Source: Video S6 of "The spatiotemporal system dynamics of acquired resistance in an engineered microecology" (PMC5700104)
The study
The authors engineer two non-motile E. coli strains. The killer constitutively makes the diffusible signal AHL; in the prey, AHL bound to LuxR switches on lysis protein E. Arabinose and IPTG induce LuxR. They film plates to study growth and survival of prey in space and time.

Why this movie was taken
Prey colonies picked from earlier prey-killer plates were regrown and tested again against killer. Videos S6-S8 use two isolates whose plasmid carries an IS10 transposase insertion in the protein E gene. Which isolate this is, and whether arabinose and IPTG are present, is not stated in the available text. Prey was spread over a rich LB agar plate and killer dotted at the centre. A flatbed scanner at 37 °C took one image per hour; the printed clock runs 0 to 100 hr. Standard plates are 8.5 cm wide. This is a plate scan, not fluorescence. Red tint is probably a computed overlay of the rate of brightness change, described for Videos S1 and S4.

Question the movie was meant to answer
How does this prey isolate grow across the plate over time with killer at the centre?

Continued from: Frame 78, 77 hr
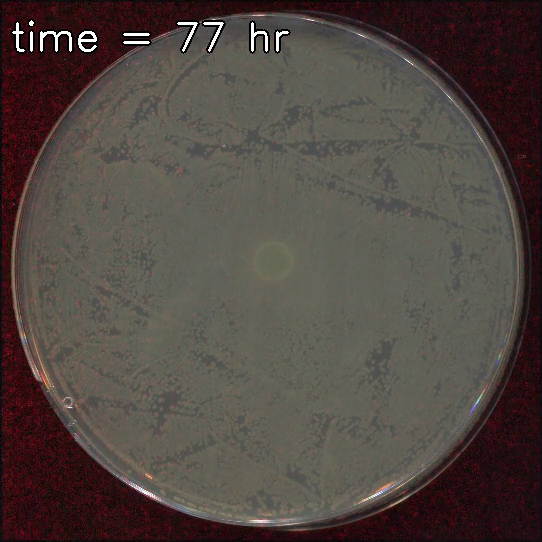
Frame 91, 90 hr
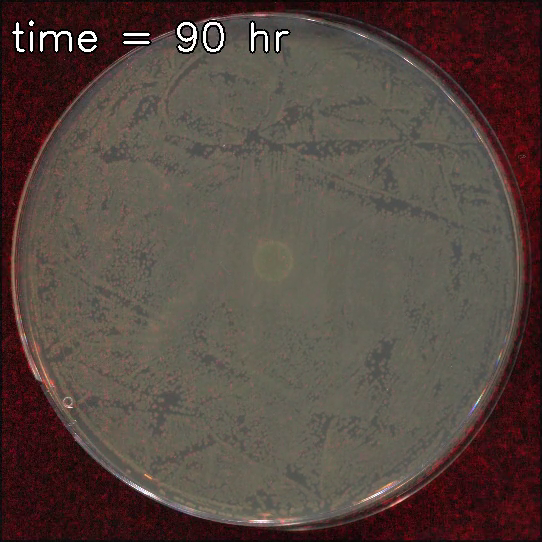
Both strains stay in the settled state, with almost no net growth or loss over these 13 hours. Prey remains continuous up to the killer, and the cell-poor streaks and the small colonies inside them keep their outlines, as expected of non-motile cells that have probably exhausted usable nutrient. Faint speckled activity, mainly in the gap-rich lawn on one side, strengthens at 81 hr, weakens, and returns by 88-90 hr. It forms no front, and the area outside the plate also brightens from 86 hr, so scanner variation or drying agar is likelier than renewed growth. Lawn, killer and nearly bare gaps all turn slightly yellower together, which also points to slow ageing or drying of the whole plate.

The killer spot keeps its size. Its rim stays as distinct as at 77 hr, so the slight change seen then has lasted, consistent with ageing or drying at the colony edge.

Coexistence has now lasted days without clearing, but quiet, non-growing prey remains a poor test of whether E still works, and stable density does not show that all cells are alive.

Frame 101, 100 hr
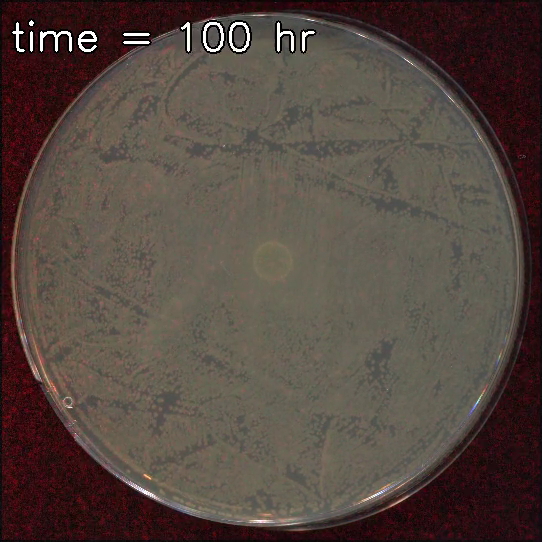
Both strains end the movie still settled, with no visible net growth or loss from 90 to 100 hr. Prey remains continuous up to the killer spot, which keeps its size, and the cell-poor streaks and their small colonies keep their outlines. Faint speckling over the lawn weakens by 97-98 hr and returns slightly at 100 hr without forming a front, so it is probably scanner variation.

Overall, this prey isolate covers nearly the whole plate with killer at its centre and is never visibly cleared. The most informative test came early, when prey touching an already dense killer kept growing at 10-15 hr with almost no distance for AHL to cross. On the authors' plate with parental prey around killer, prey in the same position thickens only about half as much as the distant lawn by 18 hr. The contrast fits IS10 having disabled protein E, but whether the two plates carried the same inducers is not stated, so scarce LuxR cannot be excluded. The trigger of the 17-47 hr wave remains unresolved, and the scan cannot tell how many settled cells are still alive.

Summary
Two non-motile E. coli strains share the plate and can interact through diffusing AHL, which should trigger protein E lysis in prey with an intact circuit. At 0 hr neither strain is dense enough to see. Killer becomes visible by 7 hr and prey from about 8 hr. Prey fills most of the plate by 15 hr, leaving streaks probably set by uneven spreading, then slows from 16 hr, probably as nutrients or oxygen run short. From 17 hr a second change spreads outward from the killer through this quieting prey, while the killer spot itself is still brightening. It reaches about 7 mm beyond the spot at 22 hr and the margin by 40-42 hr, and has largely faded by 47 hr. It leaves a continuous lawn, more even where cells are present and brighter by about half of what the main growth phase added, so it is a gain and not lysis. Both strains then change very little to 100 hr, and the killer spot keeps its size.

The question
The isolate grows across nearly the whole plate, including up to the killer, and is never visibly cleared. Brightness rises in two phases: a main rise from about 8 to 16 hr, then a killer-centred wave from 17 to 47 hr that is probably further growth together with altered optics. The movie answers how the lawn develops clearly. The 10-15 hr frames show prey gaining beside dense killer, 22 and 38 hr show the wave, and 100 hr shows lasting coexistence. It answers why only partly. On the authors' parental-prey plate (Video S4), prey next to killer thickens only about half as much as distant lawn by 18 hr, so its absence here fits a disrupted E gene; but inducers are not stated to match, scarce LuxR would look the same, and weak or partial lysis could be hidden.

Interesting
First, the wave starts at about 1.2 mm per hour and quickens to about 1.8, where simple diffusion should slow, and it continues beyond cell-poor streaks. A second isolate with killer (Video S7) shows nearly the same wave. Parental prey alone (Video S5) brightens in one phase with no such wave; its late rings, from about 65 hr, are losses of brightness that arise off-centre without killer. Prey may relay a metabolite or pH change, or become more sensitive with age; AHL could start it. I am confident of the killer-centred start, unsure of the cause. Killer lacking AHL synthesis, an AHL-only spot on this isolate and pH dye would help separate these.

Second, the lawn brightens as the wave passes, after growth had slowed, but mainly at longer wavelengths, unlike the first rise. This could be a second growth phase on leftover nutrients, larger or altered cells, a pigment, or a changed medium, since nearly bare gaps also shift slightly in colour. I moderately favour growth with an optical change. Viable counts, dry mass, spectra and microscopy of cells ahead of and behind the front would tell.

Third, small colonies in cell-poor gaps stay active to about 51 hr, after their neighbours, probably because prey crowding depletes shared nutrient. The killer spot barely expands over 90 hours, but it also barely expands among suppressed parental prey in Video S4, where it becomes much brighter than here. Resistant prey may therefore limit the killer's density more than its spread. I am moderately sure for the colonies, less for the killer. Killer alone and varied prey density would test this.

